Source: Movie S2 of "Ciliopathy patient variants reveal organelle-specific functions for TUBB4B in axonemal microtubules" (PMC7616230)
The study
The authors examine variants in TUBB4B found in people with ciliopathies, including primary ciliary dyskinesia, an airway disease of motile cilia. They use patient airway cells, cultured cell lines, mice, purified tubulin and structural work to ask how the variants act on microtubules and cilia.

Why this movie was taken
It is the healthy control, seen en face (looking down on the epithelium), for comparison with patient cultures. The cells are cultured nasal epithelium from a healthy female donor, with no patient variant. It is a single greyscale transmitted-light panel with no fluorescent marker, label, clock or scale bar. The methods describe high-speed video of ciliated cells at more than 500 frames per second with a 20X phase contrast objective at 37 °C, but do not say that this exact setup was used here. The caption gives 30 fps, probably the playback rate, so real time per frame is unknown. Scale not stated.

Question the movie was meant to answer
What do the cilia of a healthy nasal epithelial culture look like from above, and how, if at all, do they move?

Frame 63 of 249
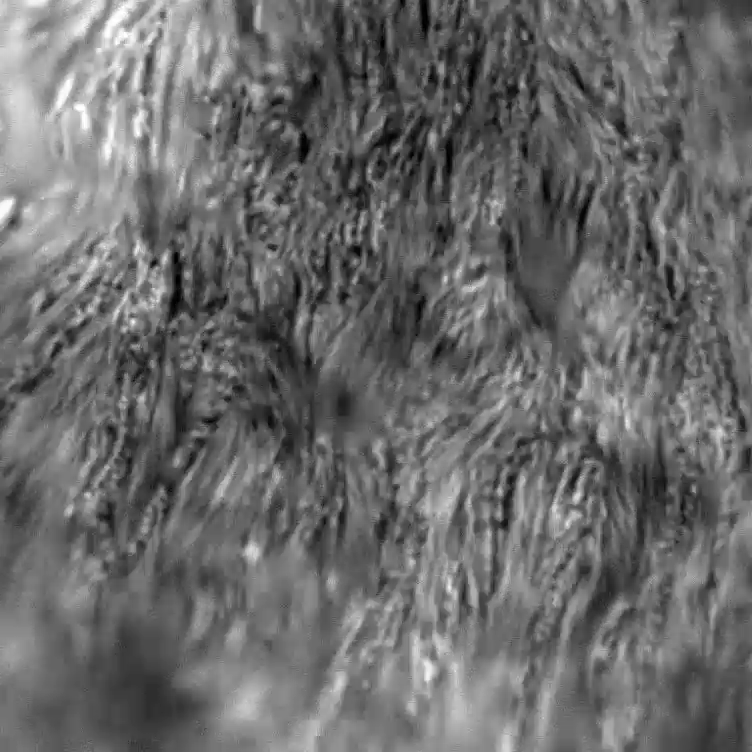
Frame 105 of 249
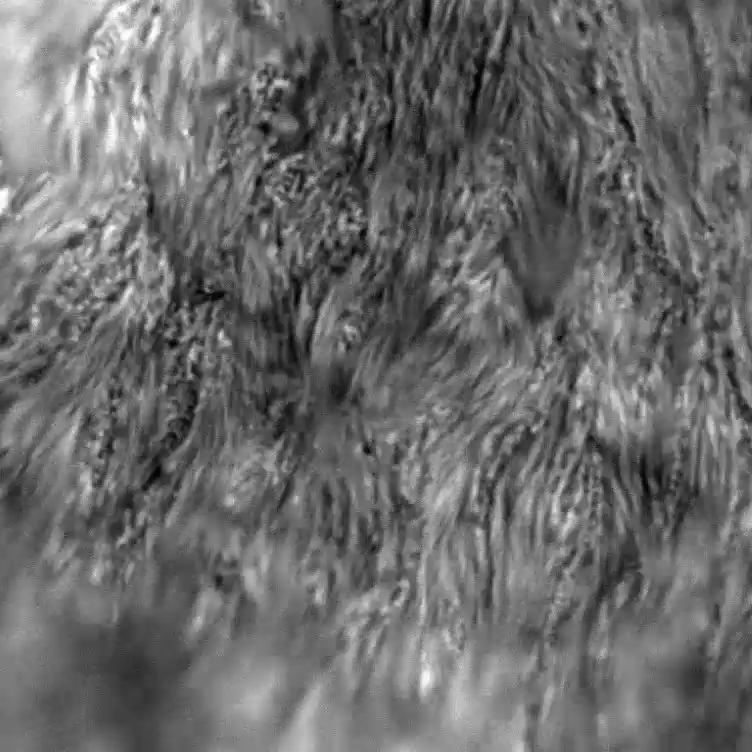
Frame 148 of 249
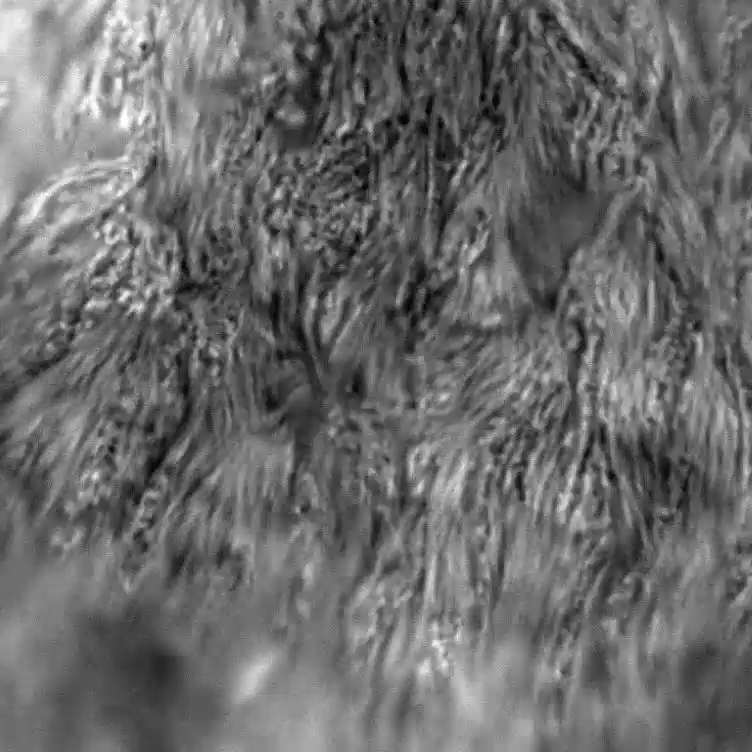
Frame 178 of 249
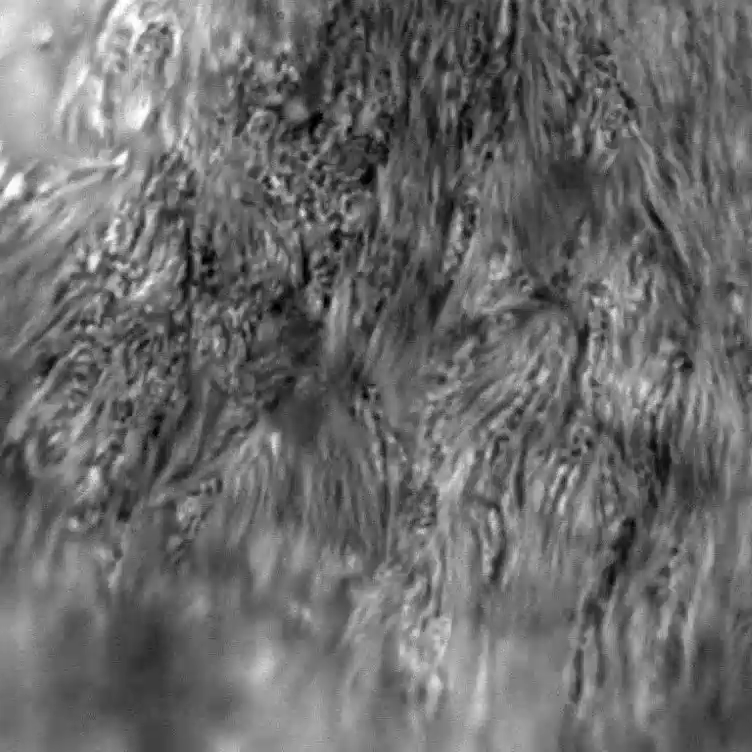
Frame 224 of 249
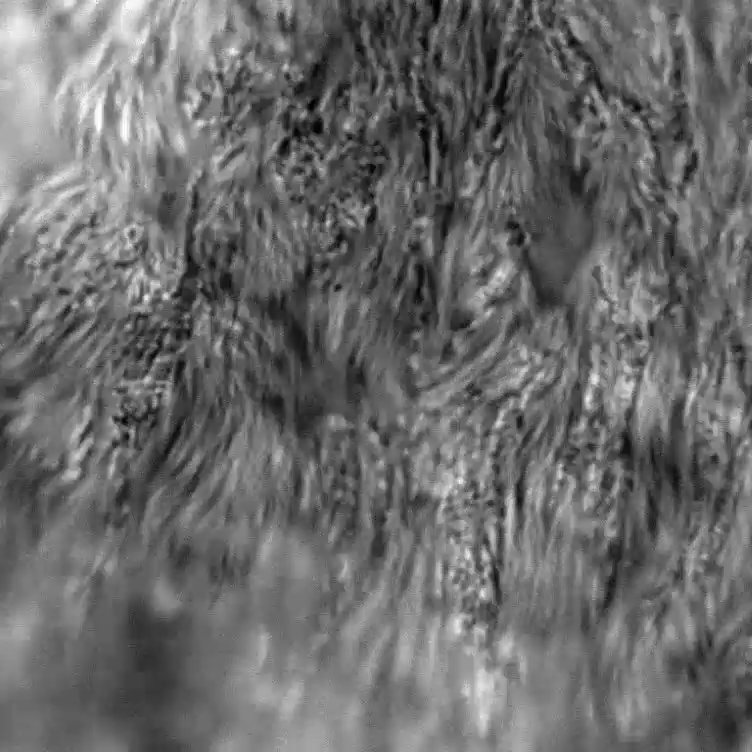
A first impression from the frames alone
Two edges of one ciliary tuft change their phase relation, so wedge opening may report the offset between two tufts. In frames 1, 15, 29, 43 and 57 the wedge is covered while a dark cleft marks the lower edge of the left-flanking tuft. In frames 8, 22, 36, 50 and 64 the wedge is open and that cleft is weak or absent. At 86, 100 and 114 the cleft coexists with a residual patch of bare surface. By 148-149 and 163 a clear cleft and an exposed wedge occur together. The wedge is bounded by two tufts, so its exposure probably depends on their relative phase as well as on the stroke of either one. That could explain its changing duration and incomplete covering without any change in the beat itself. It also means the reported lead of the wedge over the left flank may come from only one bounding tuft.

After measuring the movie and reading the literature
Neighbouring cilia patches drift out of step
Around one bare gap in one clip of healthy nasal cells, the cilia above the gap beat about two times fewer than those beside it over 16-19 beats, so their timing slips; whether this slipping sets how far the gap opens was tested and not established.

Where tufts of airway cilia meet, a smooth wedge of surface is uncovered once per stroke. The first reader saw this wedge and a dark cleft beneath the tuft on its left change their relation, and proposed that the offset between left and right tufts sets exposure.

The test of that idea came out against it. Left and right phases, with or without their difference, hardly predict frame-by-frame exposure (R2 0.05), and no pair of tufts does better than distant pairs. Three tufts reach 0.64, above the distant maximum of 0.59, but 0.55 once a source overlapping the wedge is left out. That is borderline. No second healthy en-face movie exists to repeat it.

Part of the observation stands. After the slow slide was removed, cleft and wedge are near antiphase until about frame 130, then shift by some three quarters of a cycle by frame 210. They do appear together at 148-163. The earlier evidence at 86-114 is mostly a sampling effect: the offset has not yet changed, and brief overlap occurs in the first cycles too. The course is less smooth in the left half of the cleft, which differs from the whole by up to 0.44 cycle, so simulated noise understates the error.

What is seen is a rate difference. The tuft above the wedge completes about 16 beats while those left and right complete 18.5 to 18.8. Of six tuft regions compared with the cleft, two, both above the wedge and perhaps one tuft, slip more than a cycle; three stay within 0.4; the lower one shifts 0.77 on a weak signal. Inside the wedge, two of eight bands slip 1.7 cycles, three end near their start, and three shift 0.7 to 0.8. The wedge therefore does not move as one oscillator.

Whether this mixture makes the wedge open less is inferred. Modulation is weakest near frame 90, when its halves oppose. Yet single bands fade then too, which interference between halves cannot explain, and other tuft pairs fit almost as well. Uneven sliding or a true change of stroke remains possible. Flow and texture phases also disagree about how far left and right drift, 0.93 against 0.45 cycle, so the side-tuft idea is unsupported rather than excluded.

The paper does not report this; Fig. 1W gives only control frequencies. Frequency patches with only local synchrony are known from zebrafish nose, and coordination falls with distance in human cultures. This adds one human gap in one clip.

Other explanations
1. Left-right offset sets exposure (first reader). Texture: offset moves about 0.45 cycle, mainly frames 30-110, then is -0.81 to -0.99 while the wedge changes most; prediction fails. Not a clean exclusion: by optical flow the left-right offset drifts 0.93 cycle (0.20 to 1.13), and parts of the right tuft disagree by over a cycle. About 0.12.
2. Sampling illusion from 7-frame stills. Explains 86-114, not the shift after 130. About 0.05 for the whole finding.
3. Uneven sliding, tilt or focus (3.7 to 21.7 px by region) changing what is seen at a fixed place; could cause the amplitude loss within single bands. It does not readily give 16 v 18.5 cycles. About 0.15 as main cause of the wedge's changes.
4. Phase wander or real change in one tuft's stroke, without stable rate differences. The upper tuft slips throughout, but 16-19 beats cannot separate a fixed rate from drift. About 0.2.

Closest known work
Nearest opened: PMC9940908 (passages): zebrafish nose shows beat-frequency patches matching single cells, synchrony only locally, order in kymographs changing over time; says human airway data (Feriani 2017) agree. Same: neighbouring patches with different rates. Left as new: one human nasal example followed beat by beat at a bare gap. PMC6467870 (passages): human airway cultures lose coordination with distance; no neighbour phase slip in the passages read. PMC7616080 (passages): phase slips between two Chlamydomonas flagella of one cell. PMC8827335 (opened, no match to search words). PMC11870595 (not opened; abstract): locally coordinated ciliary domains in mouse ventricles. Feriani 2017 not found or opened.

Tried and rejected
Chained and first-to-last phase correlation for the slide (19.8 v 30.6 px, disagreed; replaced; a check crashed). Left and right flow phases, with and without their difference (R2 0.05). Flow phase itself: unreliable between sub-regions, and it disagrees with texture phase (left minus cleft moves 0.62 cycle by flow, 0.04 by texture). Upper plus cleft as a pair (best cleft pair 0.19). Single tufts (best 0.19; distant singles' 95th percentile 0.26). Block maps of S3 and S4. My first draft claimed three different rates and a steady middle-to-lower wedge; the lower bands (3 of 8) slip too and the third rate is weak, so both are withdrawn.

